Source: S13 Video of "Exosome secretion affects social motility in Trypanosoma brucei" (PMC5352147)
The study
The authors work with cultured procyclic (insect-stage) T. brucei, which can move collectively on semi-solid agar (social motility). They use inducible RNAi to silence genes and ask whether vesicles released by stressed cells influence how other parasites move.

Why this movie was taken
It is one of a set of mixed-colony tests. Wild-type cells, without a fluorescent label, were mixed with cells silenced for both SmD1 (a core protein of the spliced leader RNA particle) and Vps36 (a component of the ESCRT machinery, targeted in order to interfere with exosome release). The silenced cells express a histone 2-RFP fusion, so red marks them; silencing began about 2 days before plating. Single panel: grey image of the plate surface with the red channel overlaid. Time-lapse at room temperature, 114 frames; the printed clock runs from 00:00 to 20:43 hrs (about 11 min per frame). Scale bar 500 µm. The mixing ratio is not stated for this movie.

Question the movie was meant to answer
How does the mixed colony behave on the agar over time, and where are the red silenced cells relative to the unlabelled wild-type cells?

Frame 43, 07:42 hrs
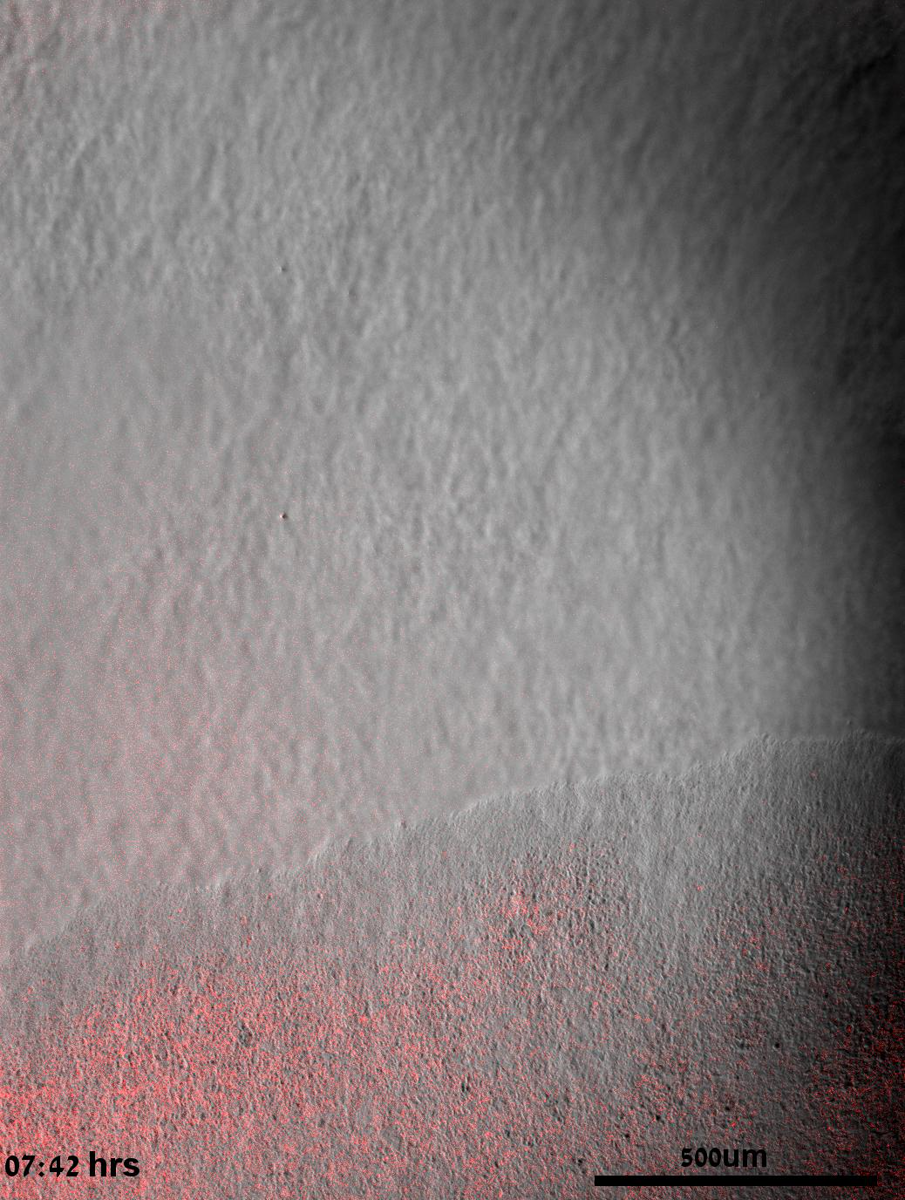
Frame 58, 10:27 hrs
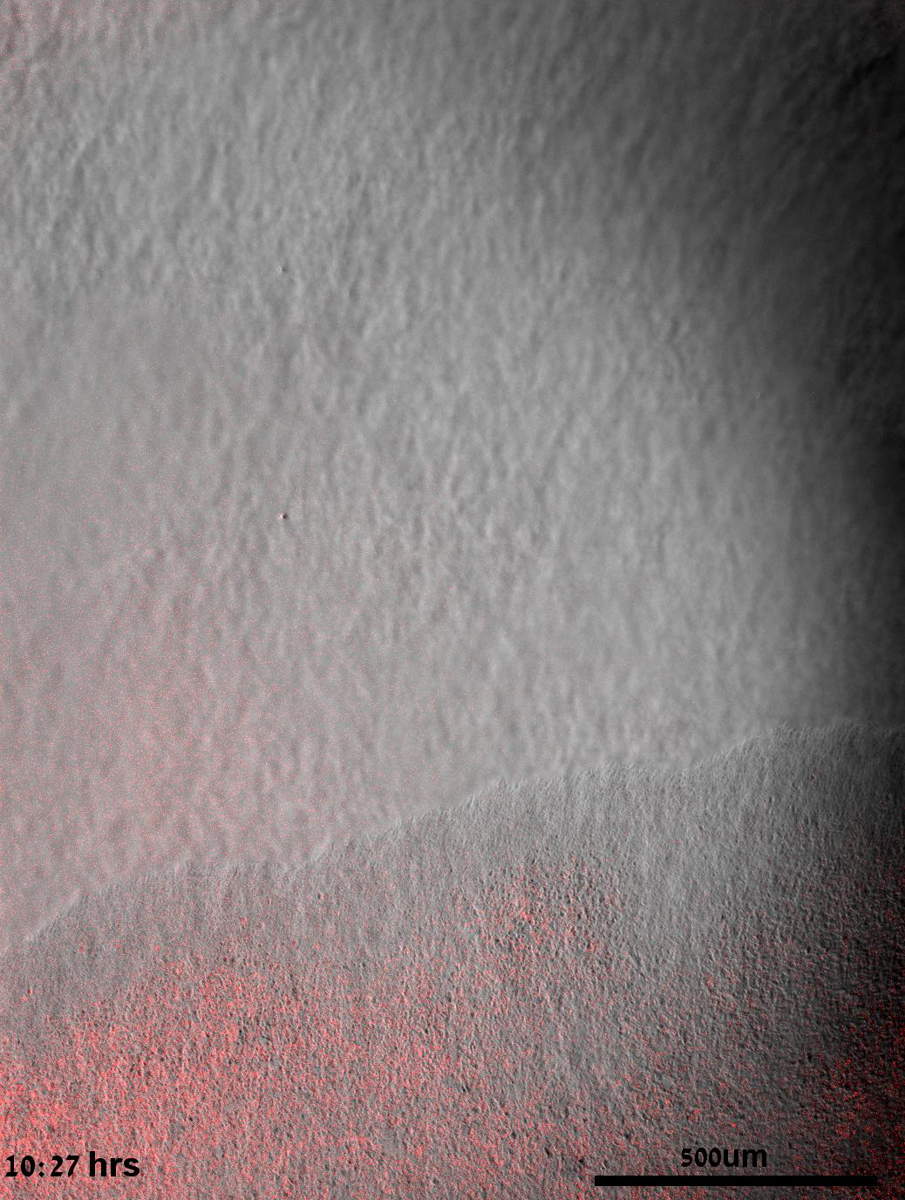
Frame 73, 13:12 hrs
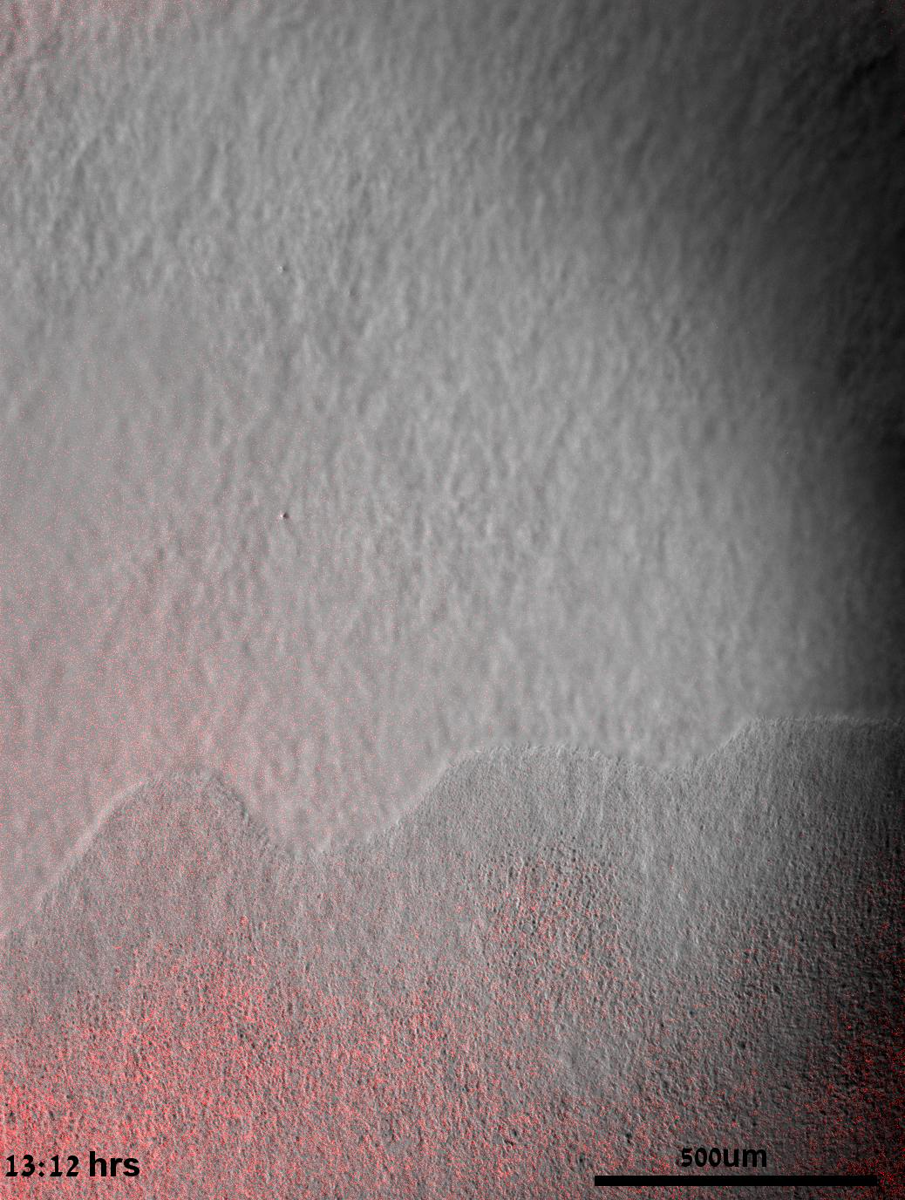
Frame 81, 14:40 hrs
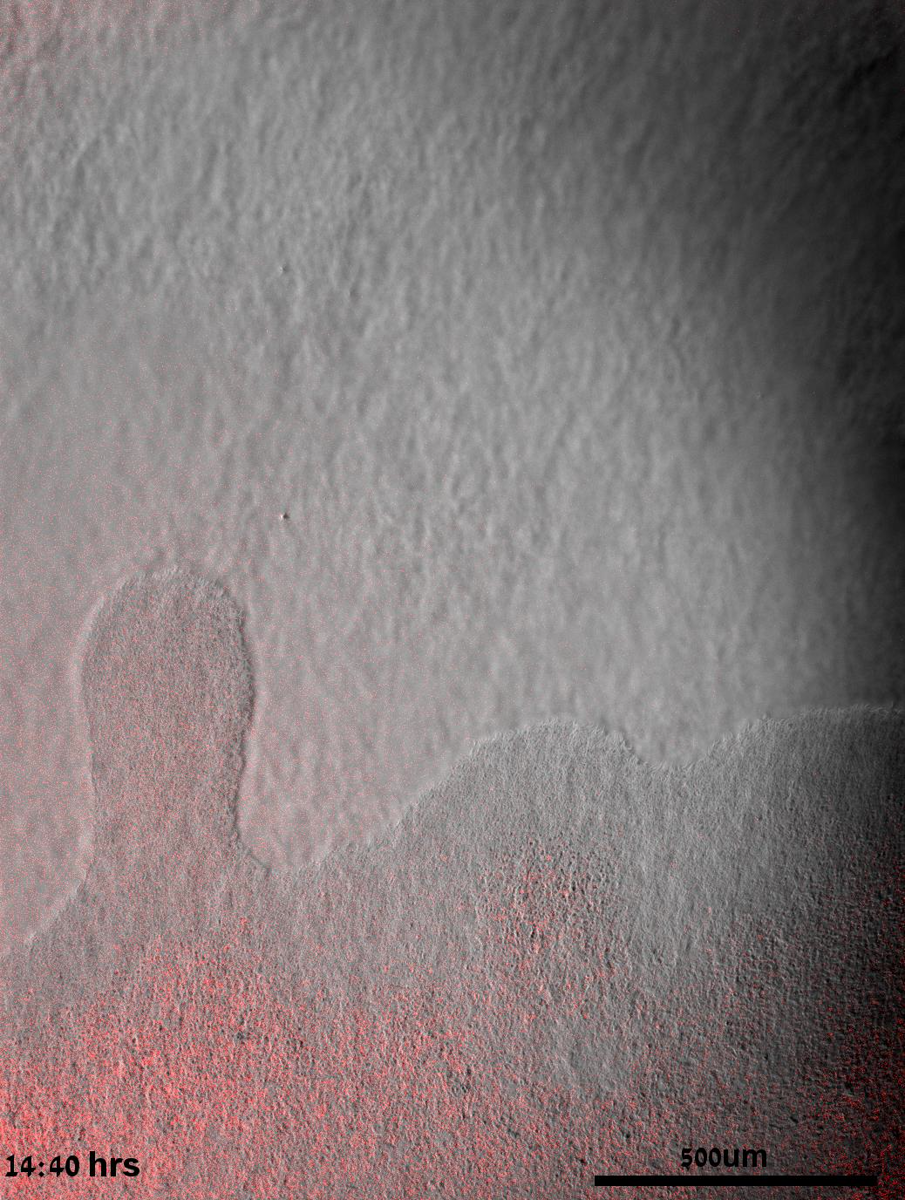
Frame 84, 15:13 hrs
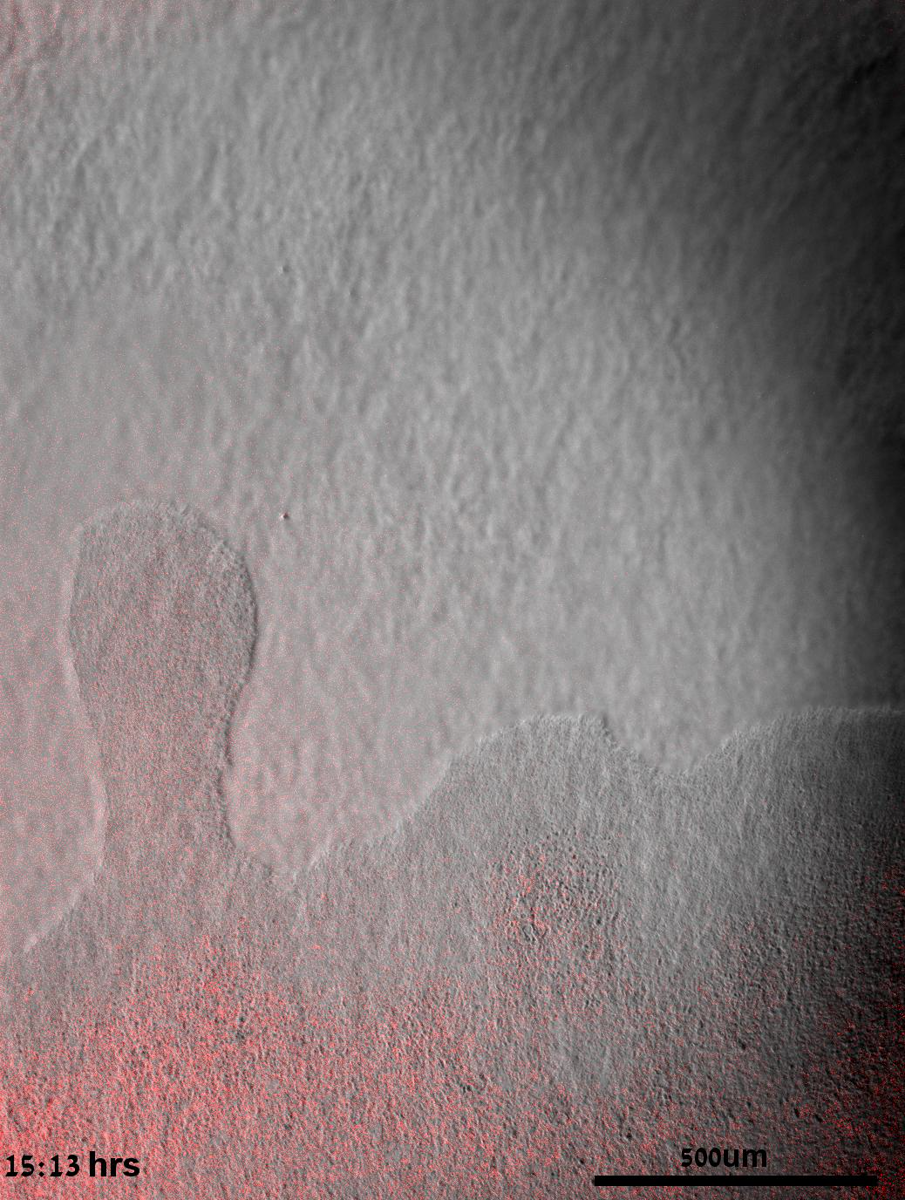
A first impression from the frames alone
Both wild-type-rich projections arise directly in front of RFP-rich foci, while the broad RFP-poor sector sends out none. Seen in the frames: the outer border of the histone-RFP population on the left becomes a dome by about frames 36-58, hours before the bulge. The first projection then starts almost over the dome's apex (frames 68-73). The second starts over the isolated central RFP patch (frames 88-94). The widest stretch with few labelled nuclei, beyond the central patch, keeps a nearly flat front to the end. If motile wild-type cells alone set where outgrowth starts, the most wild-type-rich sector would be the obvious place. Inference: silenced cells may locally promote outward movement of the wild-type cells ahead of them, through a repellent, crowding or acidification. Alternatively, both may simply mark places where more cells were plated. Two projections could match two patches by chance, and uneven illumination may hide some RFP in the dark sector. The notes describe the patches as left behind but not as predicting the outgrowth sites.

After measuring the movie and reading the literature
Do sick parasites mark where outgrowth starts?
At this one colony edge both long fingers of parasites grew out near patches rich in sick, red-labelled cells, but 1 of the 3 bulges that formed rose from a stretch with few red cells and later sank back, and one movie cannot tell whether the sick cells cause anything.

The tests that would decide this, a total-cell label and an unstressed labelled partner in many colonies, cannot be run on these movies. What follows is one colony edge with 3 bulges.

The basic geometry is there. I traced the front in all 114 frames. Red cells are several-fold denser behind the left and central front than beyond x=650 px, and 2 of 2 long fingers leave from RFP-rich ground. The trough between them is nearly pinned.

Three details change the picture. Both bulges are visible together by frames 58-62, so the second finger is a slow starter. The RFP-poor sector is not silent: a third bulge rises there, reaches 59 um at frame 80 beside a trough at 9-16 um, and sinks to 6 um by frame 112. It is distinct at 2 of 3 mask thresholds and not at the strictest. That sector is also only about 450 um wide in view, less than one bulge spacing. Finally, finger 2 stands about 90 um to the RFP-poor side of its patch.

Red density correlates with later advance, but so does grey-image texture. A robustness run over 192 settings divides them. Texture is the better predictor of where bulges start (63 of 64), frame 70 is mixed (35 of 64), and red is the better predictor of growth to frame 80 (47 of 64). I therefore withdraw the simpler claim that texture replaces red. Within the RFP-poor sector, red goes the wrong way (r -0.30 to -0.67) and texture the right way (0.41-0.62), on few red cells. Texture is not red bleed-through, and similar coarse foci occur in unlabelled wild type. That it means crowding is inferred.

The best account, at about even odds, is ordinary fingering that starts over coarse ground where poorly motile silenced cells also remain. Clusters preceding projections are known for wild type (PMC2813273), as is regular spacing (PMC8807625). Chance alignment is the main rival. An active push by silenced cells is less likely but not excluded; it would better fit which bulges mature than where they start.

The source paper shows this movie as stills and says the red cells were left behind without affecting migration. Its Fig 10 finds separate SmD1/Vps36 colonies no more repellent than wild type. Neither addresses where fingers begin. No other movie opened can test it.

What remains new is small: a description of one edge, with cause untested.

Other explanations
(a) Chance alignment: 22%. For: 2 fingers, and RFP-rich ground is about x=0-600 of 905, so both landing in it by chance is about 0.44 (inference). Against: RFP passes some surrogate tests, though one edge offers few independent positions.
(b) Silenced cells actively promote outgrowth (repellent, crowding, acid): 12%. For: RFP-advance correlation; red is the better predictor of growth to frame 80 (47 of 64) and is mixed at frame 70 (29 of 64); 2 of 2 bulges on RFP-rich ground matured and the 1 on RFP-poor ground regressed; early procyclic forms are repelled by acid (PMC8807625). Against: bulge 3 starts with little red behind it; red adds little at onset once texture is included (detrended median 0.09, range -0.25 to 0.23; raw median 0.33); red is negative within the RFP-poor sector; finger 2 is displaced to the RFP-poor side; red is also dense at x=0-140 without its own finger. Colony-scale repulsion by SmD1/Vps36 cells was no stronger than by wild type (Fig 10), which speaks against a repellent but not against crowding.
(c) Rim flow reshapes the red border: 8% as main cause, probably contributing. For: the border retreats 80-100 px at x=380-460 where the front barely moves. Against: frames 3-20 already correlate with later advance.
(d) Illumination or fluorescence-field artefact: 3%. For: a red haze on bare agar ahead of the dome rises from 3.5 to 16 and the right corner is dark (grey 15-34). Against: spot counts agree and red cells remain visible in the dark corner.
Remainder 5%: something else.

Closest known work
Nearest: PMC2813273 (Oberholzer 2010; passages opened): wild-type cells first collect in small clusters around the perimeter, and the clusters then advance as a median of 13 projections. Same: local accumulations precede fingers. Differs: no labelled silenced partner. What is left as new: only a description, at one edge, of where labelled silenced cells lie relative to 3 bulges.
PMC8807625 (passages opened): regularly spaced projections; early forms repelled by acid, late forms stay at the inoculation site. Differs: no map of non-movers against finger sites in passages read.
PMC13489481 (passages opened): model in which locally dense stuck clusters make strong gradients that influence surrounding agents, which its authors call an artefact of a noiseless simulation.
PMC6959979 (passages opened): in bacterial mixes non-motile cells at the boundary slow the front and fingers form where they are fewer, the opposite sign.
PMC4214818 (passages opened): migration time depends on inoculum density; no mixed-colony map in passages read.
PMC11653114 (not opened; abstract only): fingering metrics.
PMC5352147, source (opened): see above.

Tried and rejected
My own earlier claim that red adds almost nothing once texture is included did not survive: it came from one band and one outcome frame and holds only at bulge onset. Drift, saturation and overlay bleed-through were rejected as causes. Absolute and brightness-normalised red maps were not trusted because of agar haze and the dark corner; spot counts were used alongside. The first texture map was inflated by dark illumination on the right and was replaced by agar-normalised texture; near-front texture at frame 50 was weak even then (0.12-0.20). The 0.07 mask threshold does not support the third bulge. S11 is no replicate, its front being GFP-rich throughout. Literature searches gave no direct match in the hits listed.

